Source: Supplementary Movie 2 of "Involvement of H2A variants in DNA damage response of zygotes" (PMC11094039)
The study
The authors expose mouse zygotes (one-cell embryos made by in vitro fertilization) to γ-rays during the G2 phase of the first cell cycle, follow their division and early development, and test what two histone H2A variants, H2AX and TH2A, do in the DNA damage response.

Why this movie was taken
It is part of the basic description of wild-type zygotes, before any mutant is studied, and covers the lower doses. All embryos are wild-type. Grey images from a CytoSMART LUX2 live-imaging device, with no fluorescent marker. Three labelled, boxed groups are stacked in one field: green, top, 0 Gy (two rows of round wells); yellow, middle, 0.5 Gy (one row); orange, bottom, 1 Gy (two rows). Each well holds several embryos; some wells are cut off at the edges. Printed text gives one image every 15 min, from 13 to 20 h post-insemination (HPI); no running clock is visible in the frames supplied. The video file has more frames than that interval implies, so images may be repeated. Scale bar 200 µm.

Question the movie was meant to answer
When, if at all, do zygotes in each dose group divide from one cell to two, and does the timing depend on dose?

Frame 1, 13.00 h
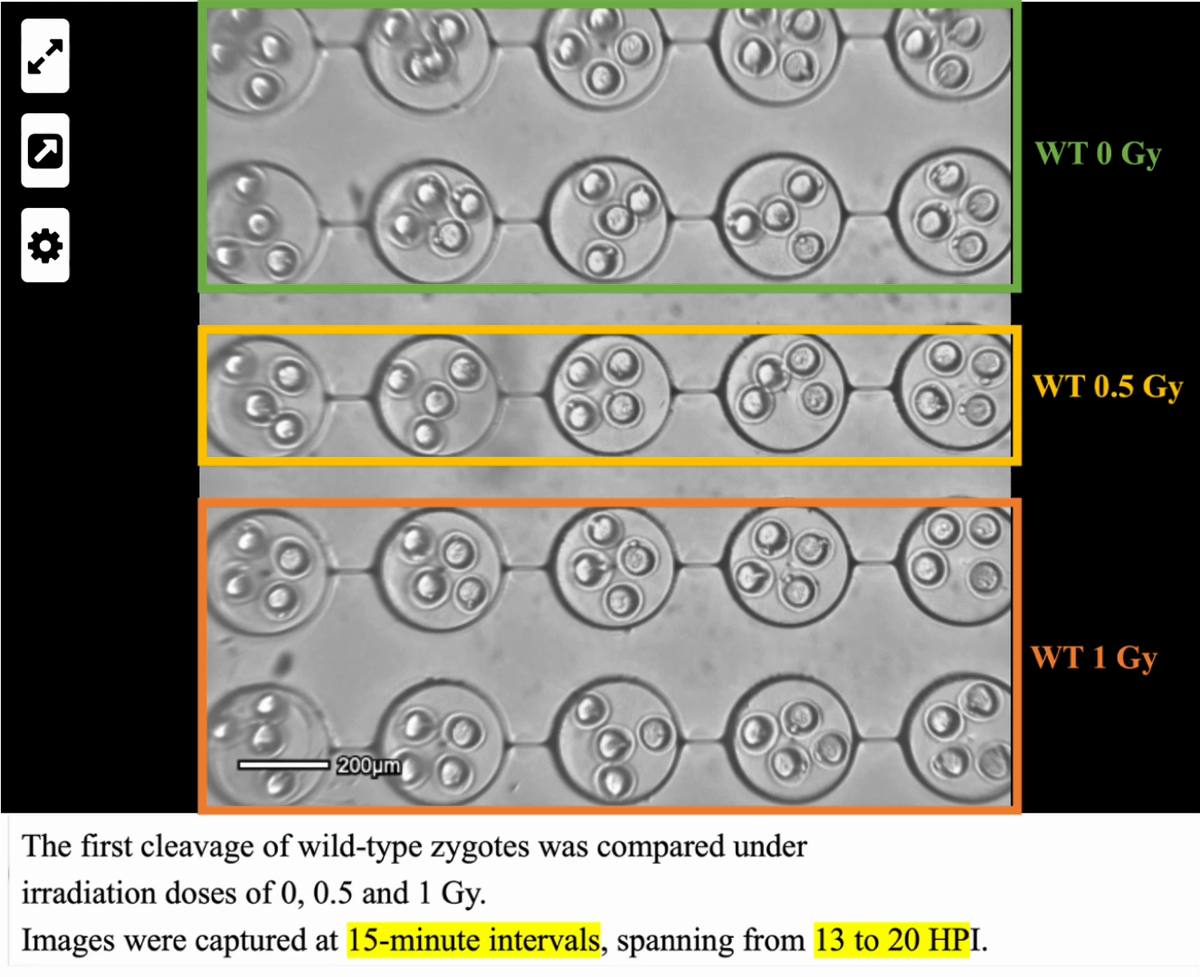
Each embryo is a mouse zygote, a single large cell enclosed in its zona pellucida and running largely on proteins and mRNAs stored in the egg. Its maternal and paternal genomes lie in separate pronuclei and replicate there. After G2, cyclin B-Cdk1 normally drives pronuclear envelope breakdown, the parental chromosomes assemble on the first spindle, and cytokinesis produces two blastomeres.

Gamma-rays given in G2 break replicated DNA just before that step. In other cells, ATM and ATR sense such breaks, phosphorylate H2AX around them and, through Chk1/Chk2, restrain the Cdc25 phosphatases that activate Cdk1; in mouse zygotes fertilized with oxidatively damaged sperm, active ATM and Chk1 accompany a G2/M arrest (PMC3769350). The experiment asks whether wild-type zygotes hold back mitosis in this way, and whether 1 Gy delays them more than 0.5 Gy.

At 13 h after insemination, the embryos clear enough to judge in all three groups are still one cell: each is a single cytoplasm within its zona, with no cleavage furrow. Small bodies beside some of them are probably polar bodies left from meiosis, not blastomeres, and some press a notch into the cell. Irradiated zygotes look as intact as controls, so any damage is not yet visible in cell shape. Pronuclei cannot be followed reliably at this resolution, so a zygote in G2 cannot be told from one already in mitosis, and entry into mitosis will have to be inferred from cleavage.

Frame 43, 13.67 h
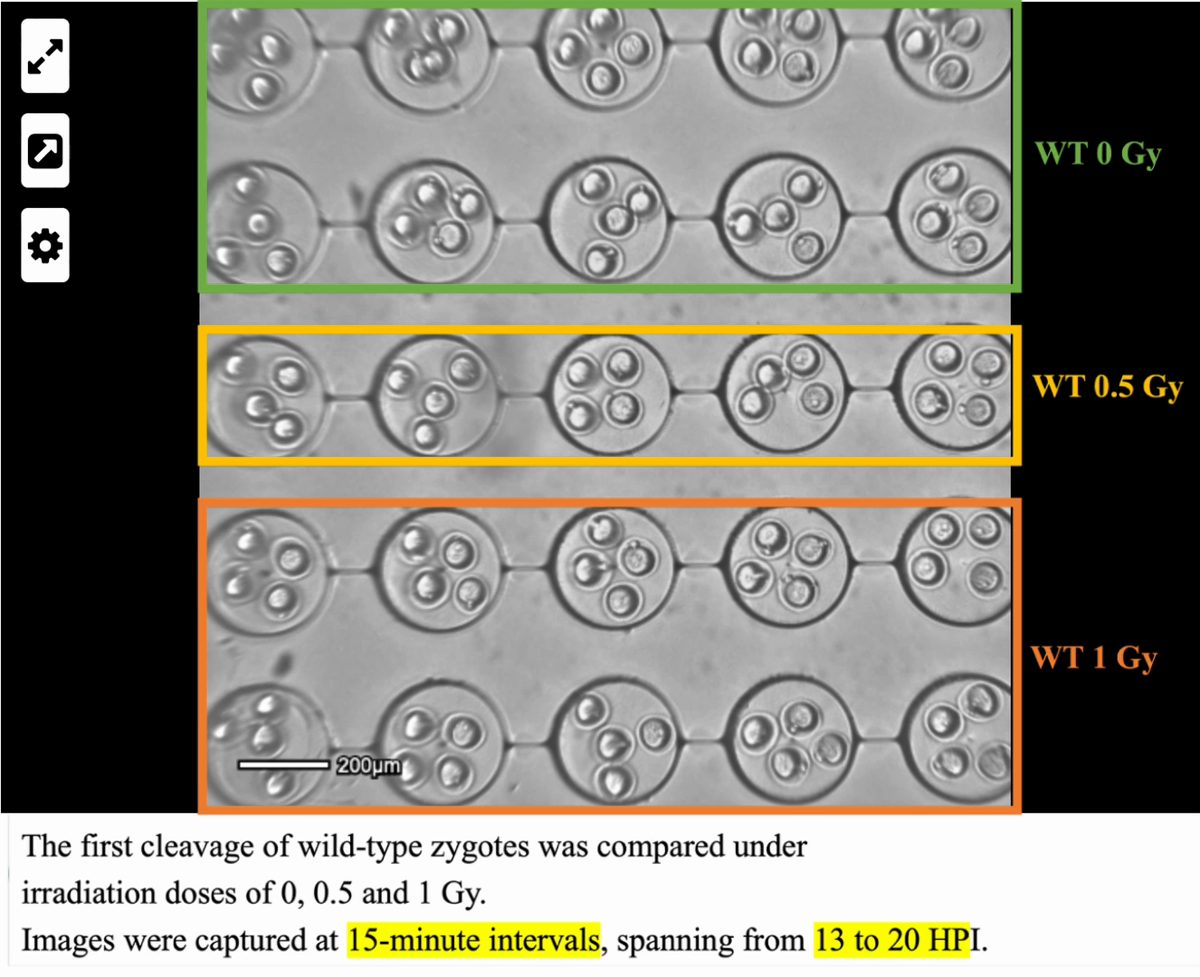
Zygotes at all three doses remain in the stretch of the first cycle before cytokinesis: over these 40 minutes no clearly visible embryo forms a furrow or splits into two blastomeres, and the cell outlines stay rounded within their zonae. Because the unirradiated controls have not divided either, the undivided state of the 0.5 and 1 Gy embryos is not yet evidence of a checkpoint delay.

The quiet surface does not mean an idle cell cycle. In G2, zygotes probably build up cyclin B while inhibitory phosphorylation still restrains Cdk1, and irradiated ones may be signalling from DNA breaks at the same time. In other work, the first mouse mitosis is long, around two hours from pronuclear envelope breakdown to cleavage, so some embryos could already be in mitosis without showing it here. Cleavage will therefore report the combined length of G2 and mitosis.

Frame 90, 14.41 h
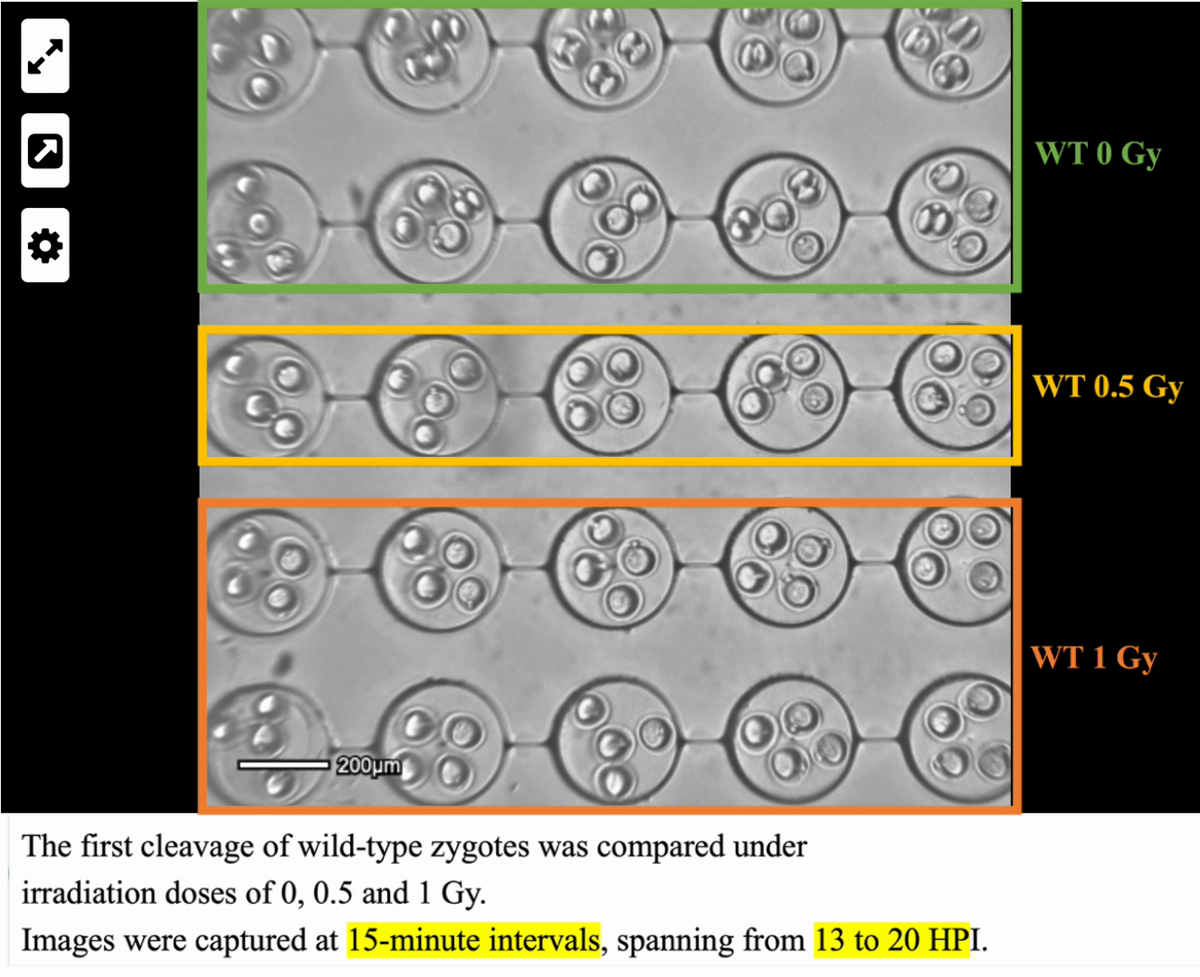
Unirradiated zygotes are now completing their first mitosis, and a gap between control and irradiated embryos opens. The first clear control cleavages, one in each row, appear near 13.9 h, about eight more embryos divide or begin to near 14.15 h, and by 14.4 h roughly 20 of the 39 controls that can be followed are two-celled or visibly cleaving. Most go from round to two-celled within about one imaging interval; one elongates first. Underneath, APC/C has probably destroyed cyclin B and securin, letting chromosomes separate and Cdk1 activity fall, so that RhoA can drive an actomyosin ring through the egg-sized cell.

No 0.5 or 1 Gy embryo has divided, out of 20 and 40 that can be followed; notched outlines in some 1 Gy cells were present earlier and have not deepened. This is the first sign of a radiation delay, probably a G2 checkpoint restraining Cdk1, although slowed mitosis would look the same. The two doses cannot yet be ranked.

In other work, a mouse zygote needs about an hour and a half from pronuclear envelope breakdown to anaphase (PMC5575289). On that timing the controls dividing now were probably in mitosis by 13 h, so the irradiated zygotes have fallen behind before or during a step that controls had already passed.

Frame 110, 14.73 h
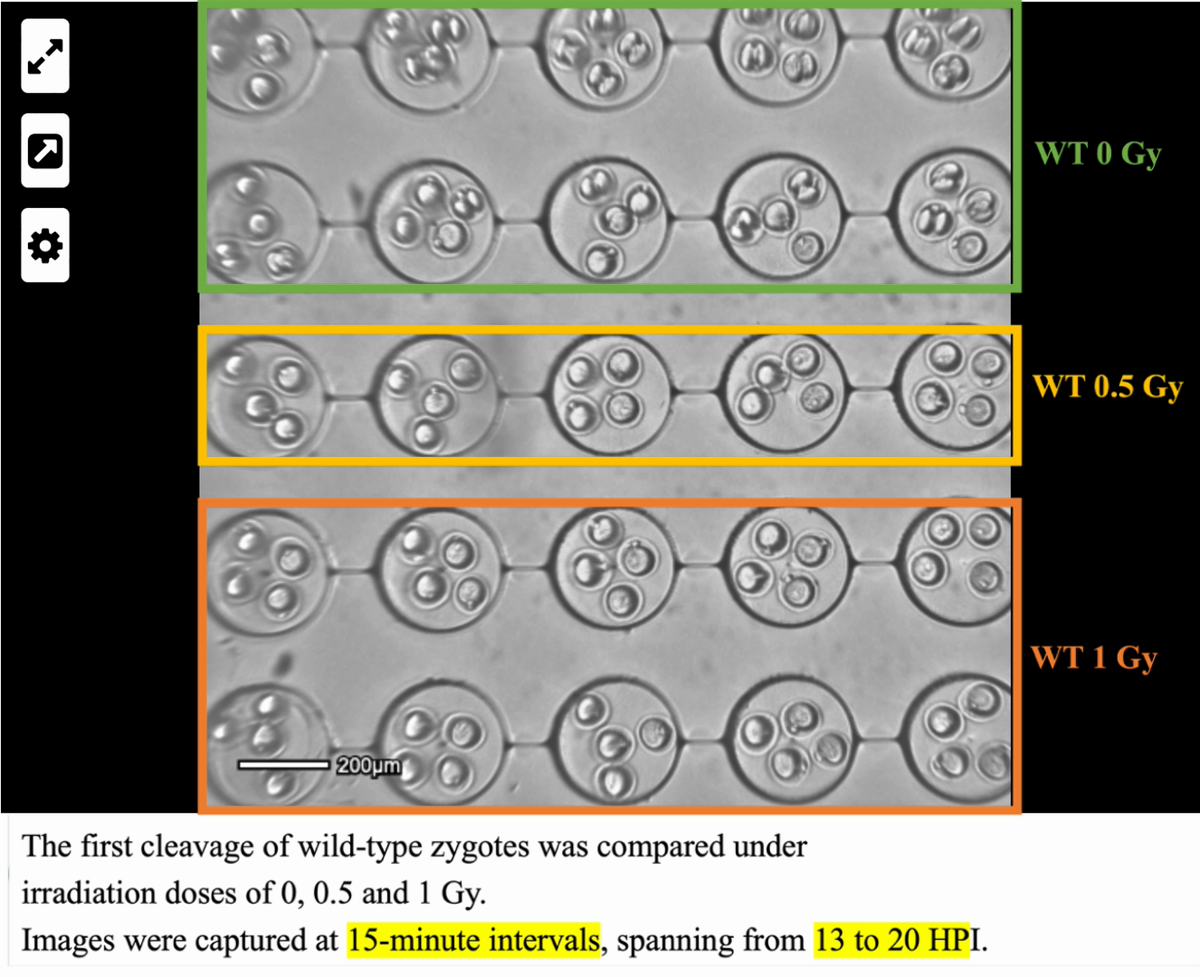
Control zygotes keep finishing cytokinesis, one embryo after another, while the irradiated ones hold back. In the last well of the lower control row, a cell that was indented on one side at 14.4 h now has a boundary across it, and a single neighbour has split into two blastomeres. Two cells in the middle lower well become two-parted, one of them with a curved boundary between overlapping blastomeres. In the upper row, a notched cell and two or three out-of-focus ones divide as well. The indented cell was probably caught with the actomyosin ring part-way through ingression, and it closed within about one imaging interval. About 28 of 39 controls have now divided and the rest are still single, so even unirradiated zygotes are not synchronous, probably reflecting differences in sperm entry and in S- and G2-phase length.

No cleavage appears at 0.5 or 1 Gy. One 0.5 Gy cell looks slightly more oval, which could be anaphase elongation, but it has no furrow. With more than two-thirds of controls divided and no irradiated embryo, a real delay is much likelier than chance lateness, though the doses still cannot be ranked.

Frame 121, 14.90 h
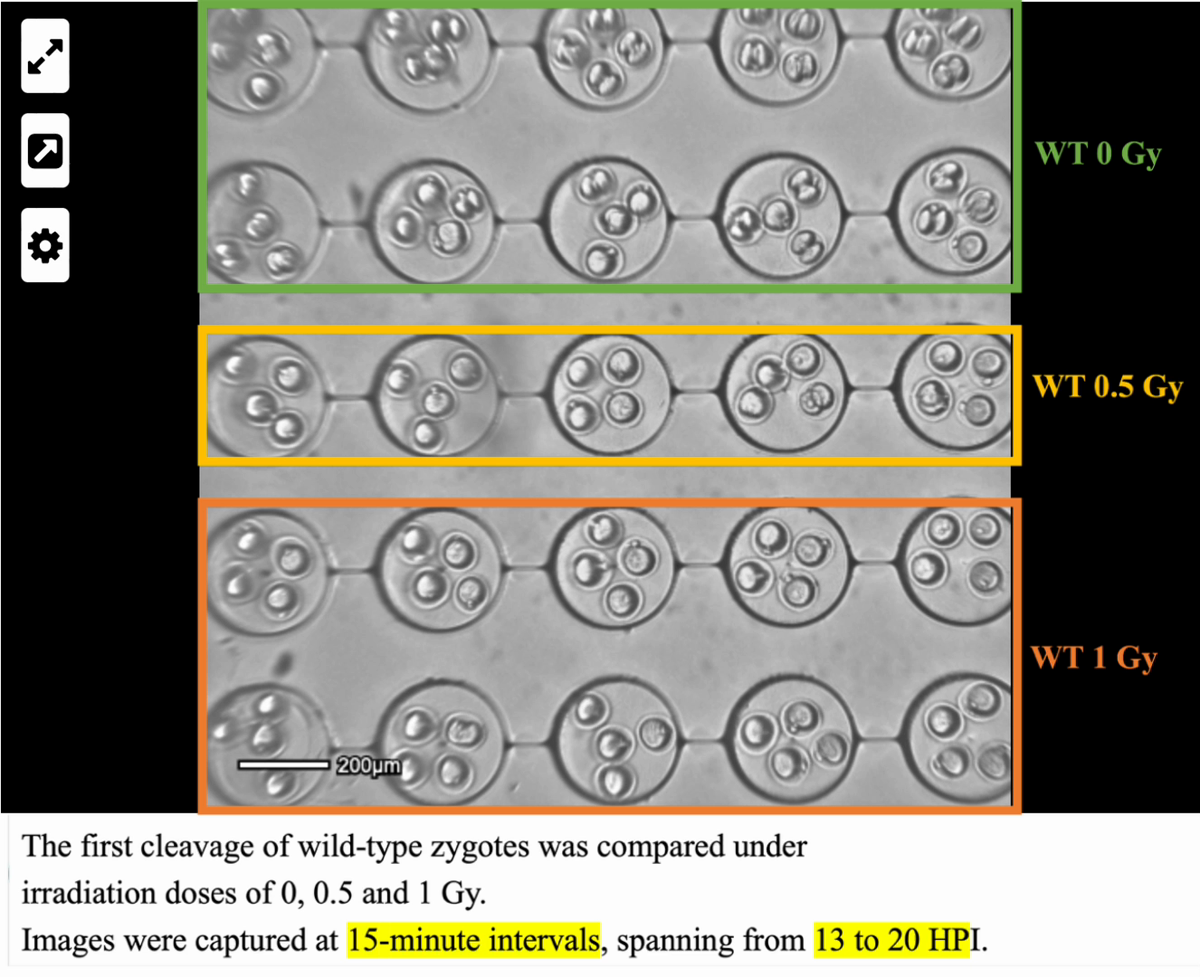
The first irradiated zygotes are now cleaving, so 0.5 Gy does not block the first division in every embryo. The 0.5 Gy cell that looked slightly oval at 14.7 h now holds two blastomeres within its zona, which supports anaphase elongation as the cause of that shape. A second 0.5 Gy cell, in the last well, has lengthened and shows a crescent-shaped boundary, so it is probably in cytokinesis. They divide about an hour after the first controls, but one or two embryos cannot give the group's delay. In other cells, 0.5 Gy leaves a few tens of double-strand breaks in a G2 nucleus, so these zygotes probably did not escape damage. They may have repaired enough breaks to release Cdk1, or already have been past the checkpoint when irradiated.

In the lower control row three more embryos have split, two of them in the out-of-focus first well, and another looks elongated. At 1 Gy no embryo has clearly divided, but one in the lower row has become oblong and faintly indented, probably in late anaphase. The two doses still cannot be ranked.

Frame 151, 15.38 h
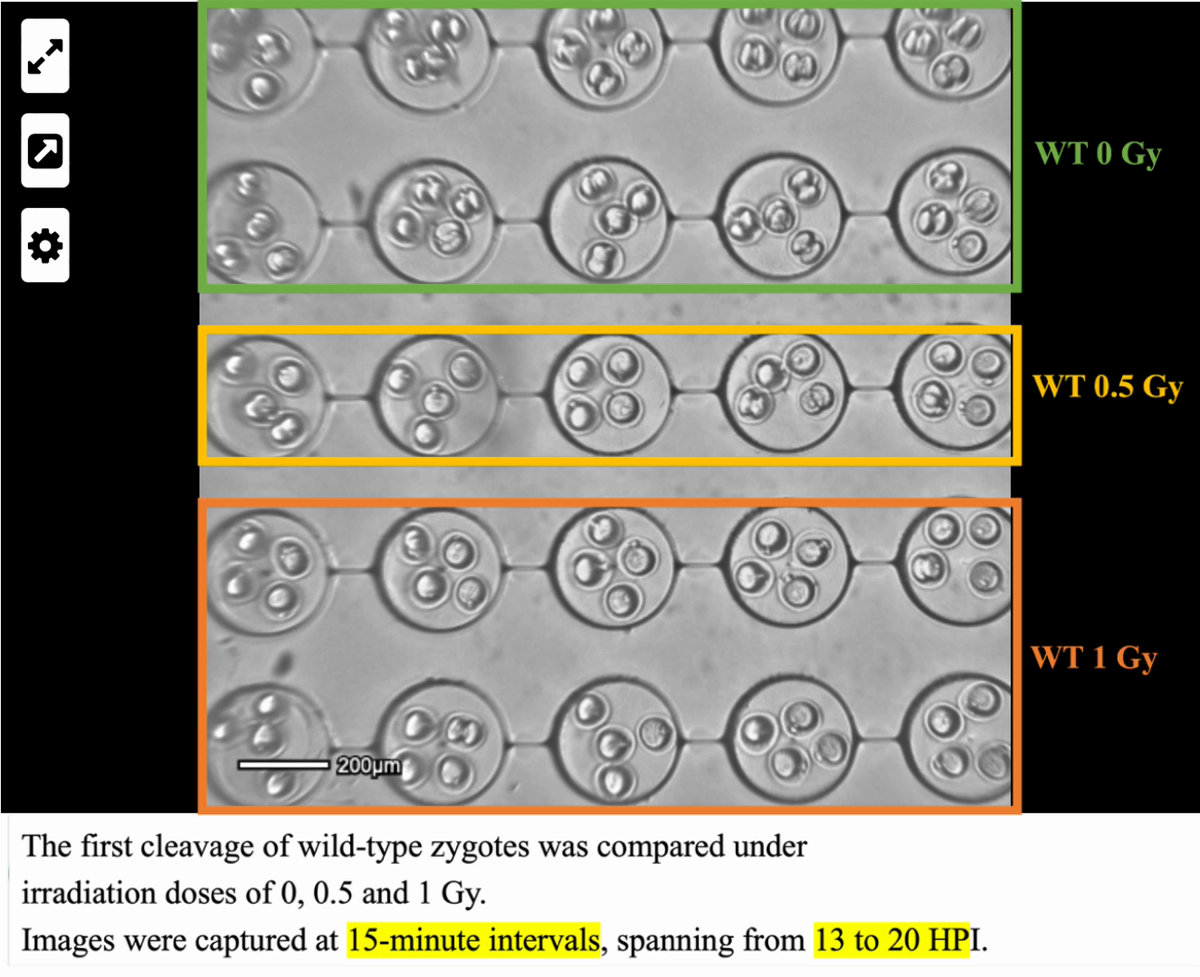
Zygotes at both radiation doses are now entering cytokinesis, so 1 Gy delays the first cleavage without blocking it in every embryo. The oblong 1 Gy cell from 14.9 h has become two blastomeres by 15.2 h, repeating the elongate-then-cleave sequence of the first 0.5 Gy divider. In the upper 1 Gy row two more cells have become two-parted, one in the second well and one in the last, and two others have changed shape and are probably starting to cleave. At 0.5 Gy, about three more embryos are two-parted or indented, making about five of 20.

In the lower control row, three more cells have divided, including the one that was elongated at 14.9 h, and another has pinched into two lobes. Only three controls now remain unfurrowed.

Most irradiated zygotes remain one cell, more than an hour after control divisions began. The first dividers probably repaired enough breaks, or had enough Cdk1 activity, to enter mitosis despite some damage; cleavage does not show that their DNA is intact. The first clear 1 Gy division trails the first at 0.5 Gy by only about one imaging interval, too little to establish dose dependence.

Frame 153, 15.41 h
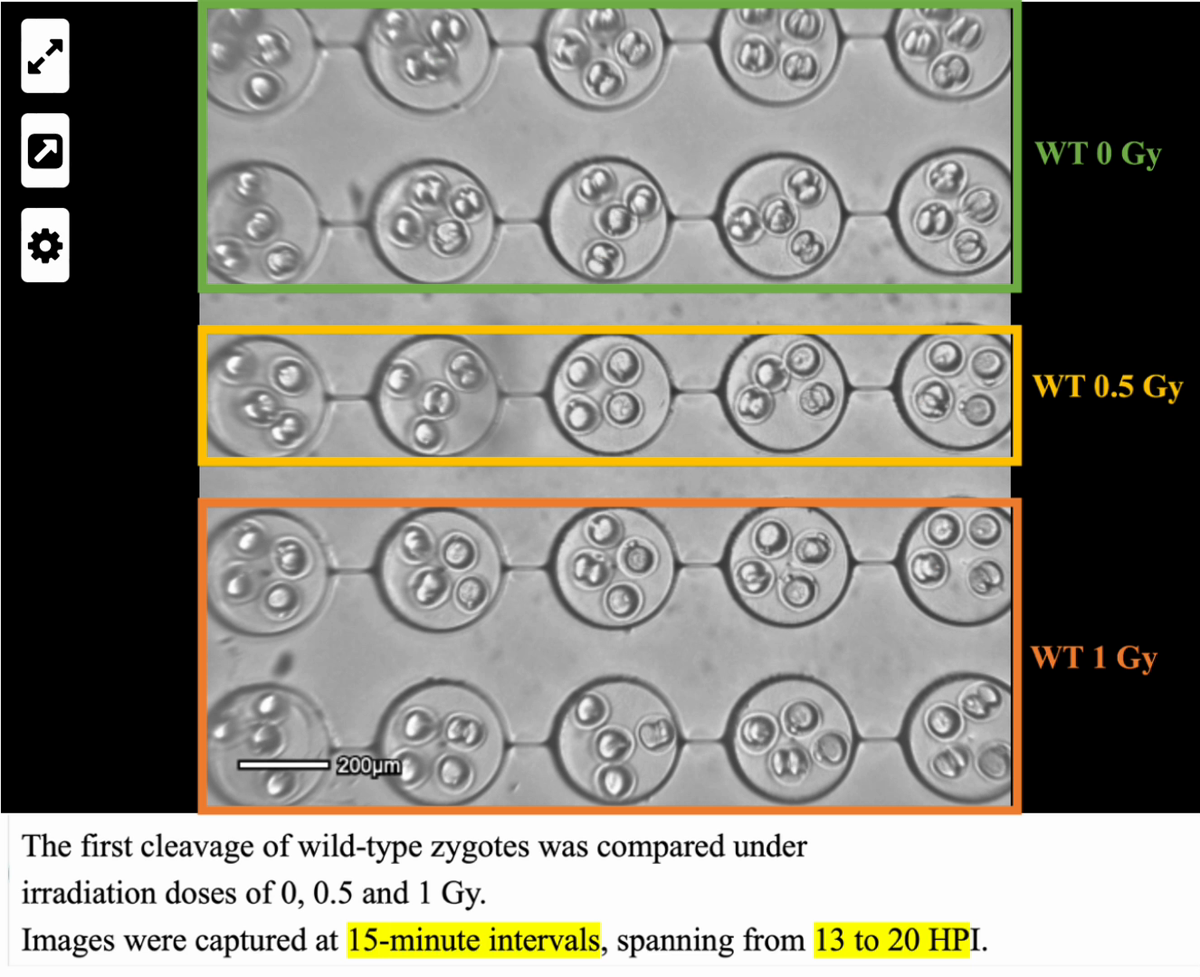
Cleavage has become a wave at 1 Gy. Within a single imaging interval, about a dozen zygotes in that group pass from round or notched to two-parted, in both rows, taking the total to about 15 of 40. Four clear cases are in the last two wells of the lower row. A cell in the neighbouring well has turned blocky, with shallow indentations, probably late anaphase with its furrow starting. In the upper row two notched cells now show two blastomeres, and others look bilobed. At 0.5 Gy, two more embryos in one well have become two-parted, making about seven of 20.

So many divisions close together suggest that these zygotes regained enough Cdk1 activity to enter mitosis at similar times, probably as checkpoint signalling fell with repair. Similar cell-cycle age at irradiation could also align them.

Among controls, the pinched lower-row cell has resolved into two blastomeres and two late single ones in that row have divided, leaving one, in the first upper well, not yet changed. The same fraction of both irradiated groups, a little over a third, has divided, so the delay does not look dose-dependent here, though many irradiated zygotes remain single.

